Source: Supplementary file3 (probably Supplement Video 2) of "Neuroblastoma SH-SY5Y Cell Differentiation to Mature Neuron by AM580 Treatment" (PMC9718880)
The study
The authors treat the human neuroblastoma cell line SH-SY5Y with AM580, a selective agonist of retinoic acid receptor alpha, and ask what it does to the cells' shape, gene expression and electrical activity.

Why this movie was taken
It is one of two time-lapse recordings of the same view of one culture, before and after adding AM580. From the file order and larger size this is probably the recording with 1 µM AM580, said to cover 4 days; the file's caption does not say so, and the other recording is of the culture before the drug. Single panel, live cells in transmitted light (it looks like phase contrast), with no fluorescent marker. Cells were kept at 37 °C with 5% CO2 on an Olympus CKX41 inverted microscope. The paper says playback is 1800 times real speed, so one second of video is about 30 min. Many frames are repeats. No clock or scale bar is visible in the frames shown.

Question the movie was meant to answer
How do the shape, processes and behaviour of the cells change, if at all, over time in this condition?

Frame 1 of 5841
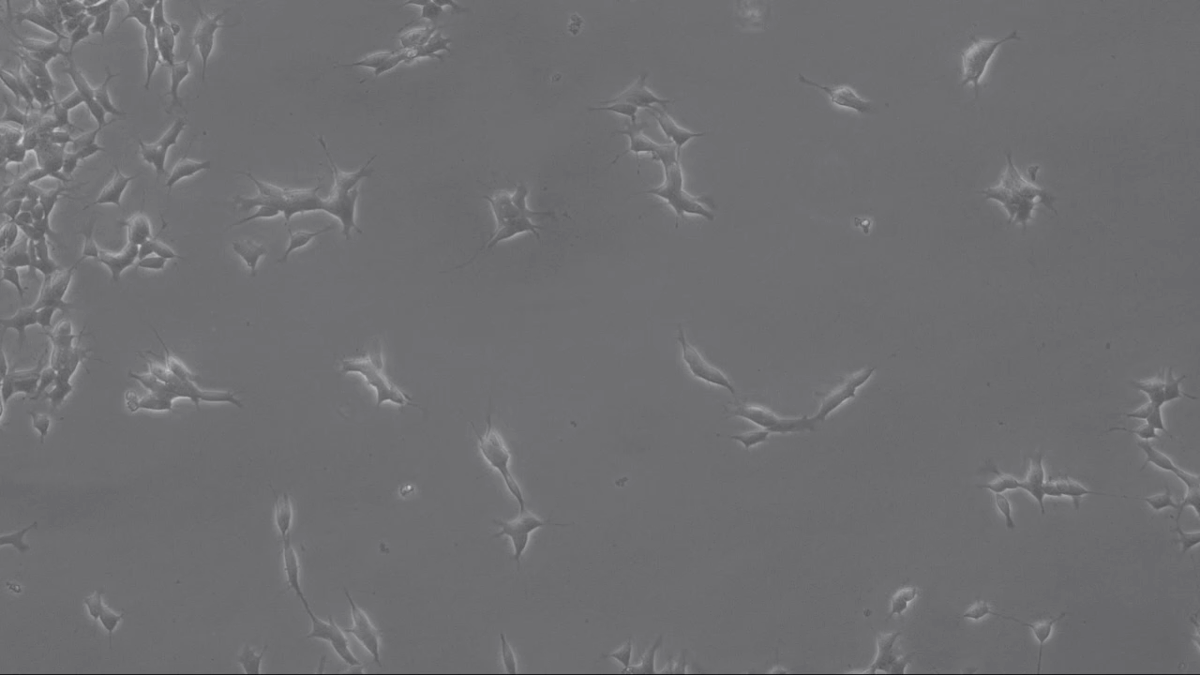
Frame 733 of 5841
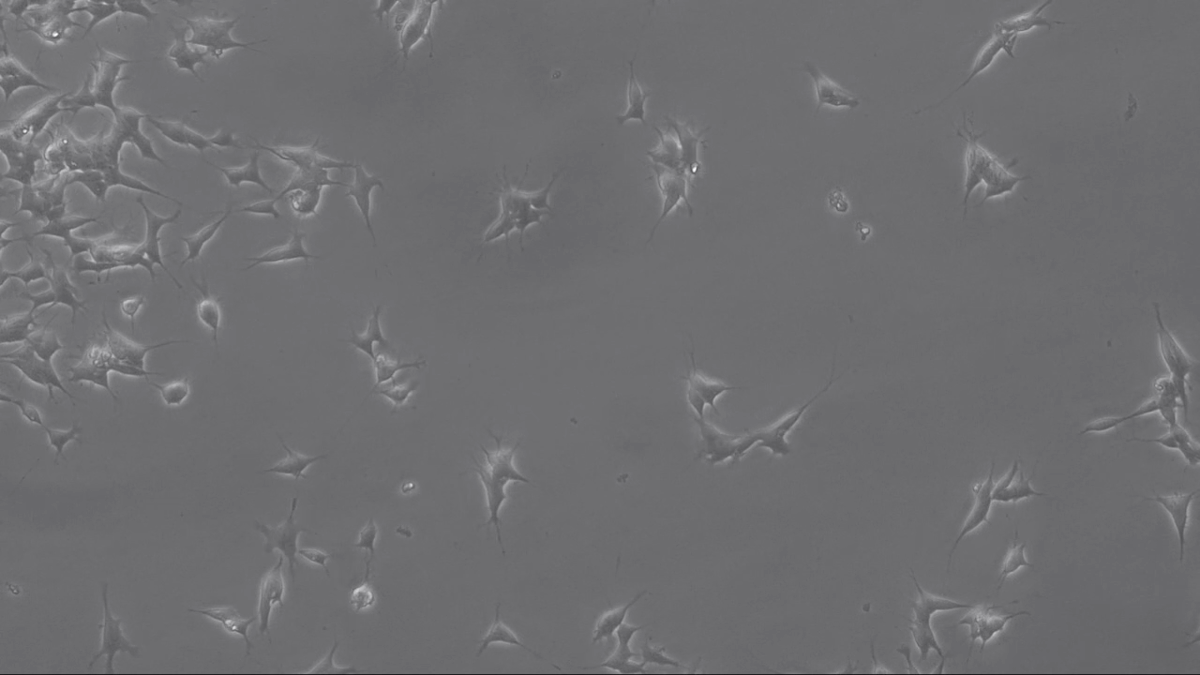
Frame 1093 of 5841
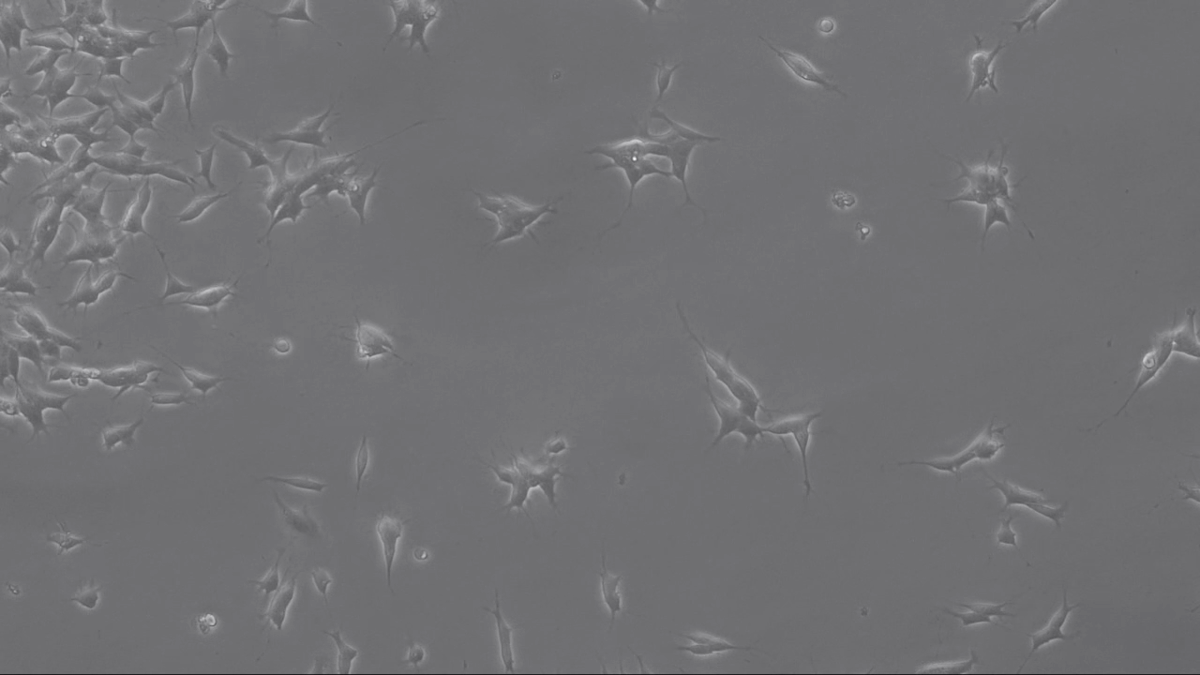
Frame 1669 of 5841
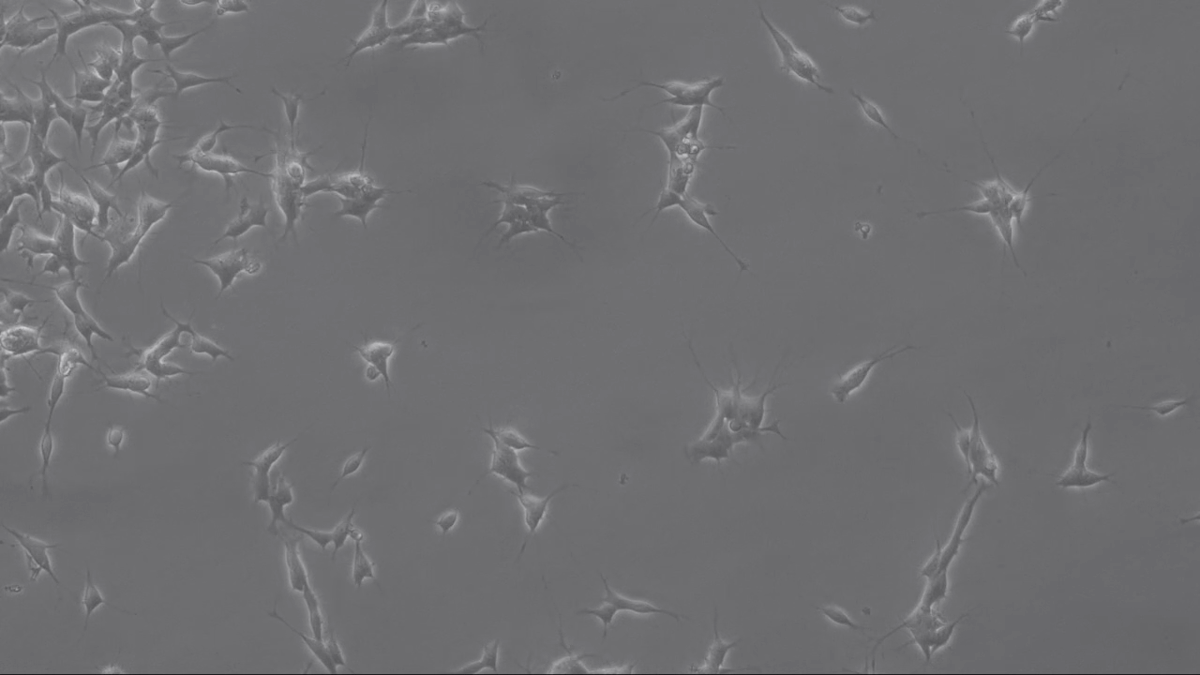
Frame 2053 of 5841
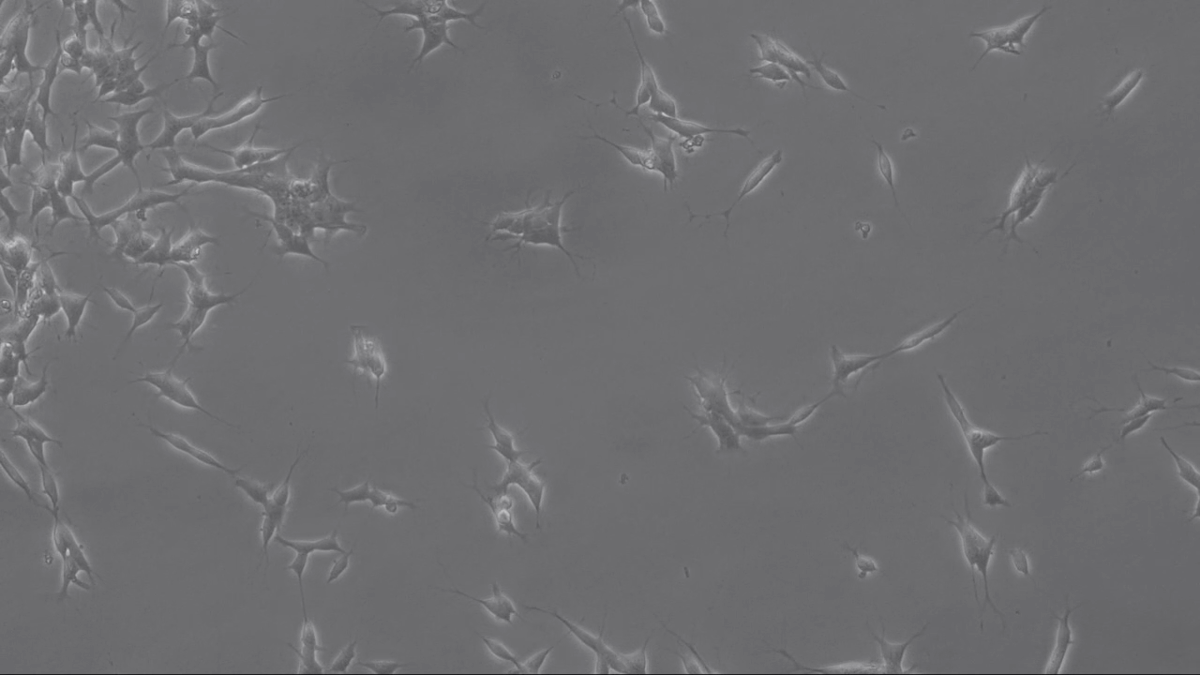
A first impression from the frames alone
Cell groups reshape within hours but keep nearly the same home positions for four days. The contact sheets show groups at nearly the same sites in frame 1, in most sampled frames, and at the end, although arms, chains and members turn over constantly. The clearest case is the upper-central neighbour, which stays within about a group diameter of its starting point throughout. The notes stress migration and partner exchange, yet net displacement of the groups is small. Inference: opposing traction within a group could cancel, or cells could be held by matrix they deposited, by adhesive patches of the dish, or by retraction fibres that guide them back. Established knowledge: cells can deposit adhesive matrix that biases later movement.

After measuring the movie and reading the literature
Restless cell clusters stay put for four days
In one dish of human neuroblastoma cells, seven of ten small groups or cells followed from the first frame ended four days later within about a group's width of where they started, although they changed shape all the time; why they stay is untested.

The tests that would give a cause, tracked nuclei, traction, matrix staining and reseeding, cannot be run on these files. What can be tested is whether groups keep their places, and in this one culture most do.

All six groups the first reader named ended 5-47 px from their start after about 96 h, less than a group's width. When every open-field object in the first frame was used as a seed, seven of ten ended within 50 px. The stage is steady to 0.2 px. At nine of ten followed sites displacement rises less than 1.4-fold from 12 to 72 h, where free diffusion would give 2.4-fold; the tenth, G, left and joined its neighbour. Occupancy stays correlated at 93 h beyond a 13 px per hour random walk, but a 10 px per hour walk is only about two standard deviations away.

Several measurements limit the claim. Excursions reach 118 px. Retention within 50 px over 24 h falls from 10 of 10 on the first day to 5 of 13 on the third. Turnover is not constant: B was isolated for 60 h while its mask grew, so its members were probably the same cells and progeny (inference).

The pre-drug movie is the same field, shifted. Its map correlates with the later one at 0.60 against a chance maximum of 0.28, yet only four of eight objects followed backwards stayed put that day. Larger objects stay more often than small ones, 24 of 31 against 7 of 17 with drug and 4 of 5 against 8 of 17 before it. No drug effect on this retention is seen, though the numbers before the drug are small.

Short-term movement falls with size. Opposing traction would do this, but so would simple averaging of members. Some lone or few-cell objects also stay. Used ground near cells is refilled more often than unused ground, but a tethered cell swinging back does the same, the trend is not consistent at long distance, and G's site stood vacant for 14 h. Sticky patches are not excluded; one group, C, formed where cells met.

The passages and the figure examined in the source paper do not report site retention. The nearest opened paper shows single epithelial cells trapped by their own deposited footprints. What remains new is a description of multicellular neuroblastoma groups in one dish that resembles this, with cause untested.

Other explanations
1. Slow motility, growth in place and shape jitter, no memory (about 25%). For: the 10 px/h walk lies within about 2 SD; B and F masks grow in place. Against: RMS rises under 1.4-fold from 12 to 72 h at 9 of 10 sites.
2. Footprint or matrix memory as main cause (about 20%). For: empty pixels 20-30 px from a cell are refilled within 4 h at 0.22 if never occupied and 0.69 if occupied >30% of the time. Against or unresolved: pixels are not independent, a tethered cell swinging back gives the same result, and beyond 60 px the trend is not monotonic (60-90 px, 12 h: 0.14, 0.17, 0.31, 0.51, 0.34; 90-140 px: 0.12 never, 0.07 for >30%). Site G, used for about 3 days, then stood vacant 14 h.
3. Adhesive patches of the dish (about 10%). For: map correlation across both movies. Against: C formed where cells met, and a rover stopped near the later site I. Not excluded; no coating test.
4. AM580 pins the cells. Not supported: size-matched 24-h retention is alike (24/31 against 4/5; 7/17 against 8/17). Larger objects do move less at 2-4 h in main (1600-3200 px area: 26 against 46 px at 4 h), but group make-up, culture age and drug are confounded.
5. Stage drift or chance coincidence of sampled frames: rejected.

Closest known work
Nearest, PMC8257581 (opened in passages): single MDCK and Caco2 cells (RPE1 more weakly) leave fibronectin- and laminin-containing footprints, stay within visited areas and show ageing and subdiffusion in 1D and 2D. Same: restriction to visited ground over days. Different: it proves footprints with conditioned substrates and staining, in single epithelial cells; no such test exists here. Left as new: a multicellular neuroblastoma description in one dish, with no mechanism shown.
PMC3222678 (opened in passages): rat neurons on patterned Matrigel cluster, with a proposed balance of neurite tension. Same: mechanical coupling and clustering. Different: clusters gather at pattern centres; no four-day home positions in the passages read.
PMC2254429 (opened in passages): retinoic acid reduces SK-N-SH migration in wound and chemotaxis assays. Same: retinoid and neuroblastoma motility. Different: population assays, no group tracking.
PMC6783273, PMC3904852 (clustered neuronal cultures) and PMC6324209 (subdiffusive migration): abstracts only, not opened.

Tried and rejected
First segmentation script gave no output; replaced by a local-variance mask checked by overlay. Overlap tracks of 5 h or more under-sample rovers and include debris, so shorter debris-masked tracks and a local-mass tracker were added. Centroids in a fixed 70 px window are bounded by construction and not used. Ten sites were partly chosen after the fact, so all-object seeding was added. My first reading that pinning is weaker before the drug is withdrawn: overall 12/22 against 31/48, but size-matched counts are alike. My statement that most sites were occupied before the drug is also narrowed: in the control a 30 px disc at the site was more than half filled on average at 5 of 10 sites (0.51-0.73; the others 0.15-0.42). The restoring slope and refill test cannot separate memory from jitter or tethering. One culture.

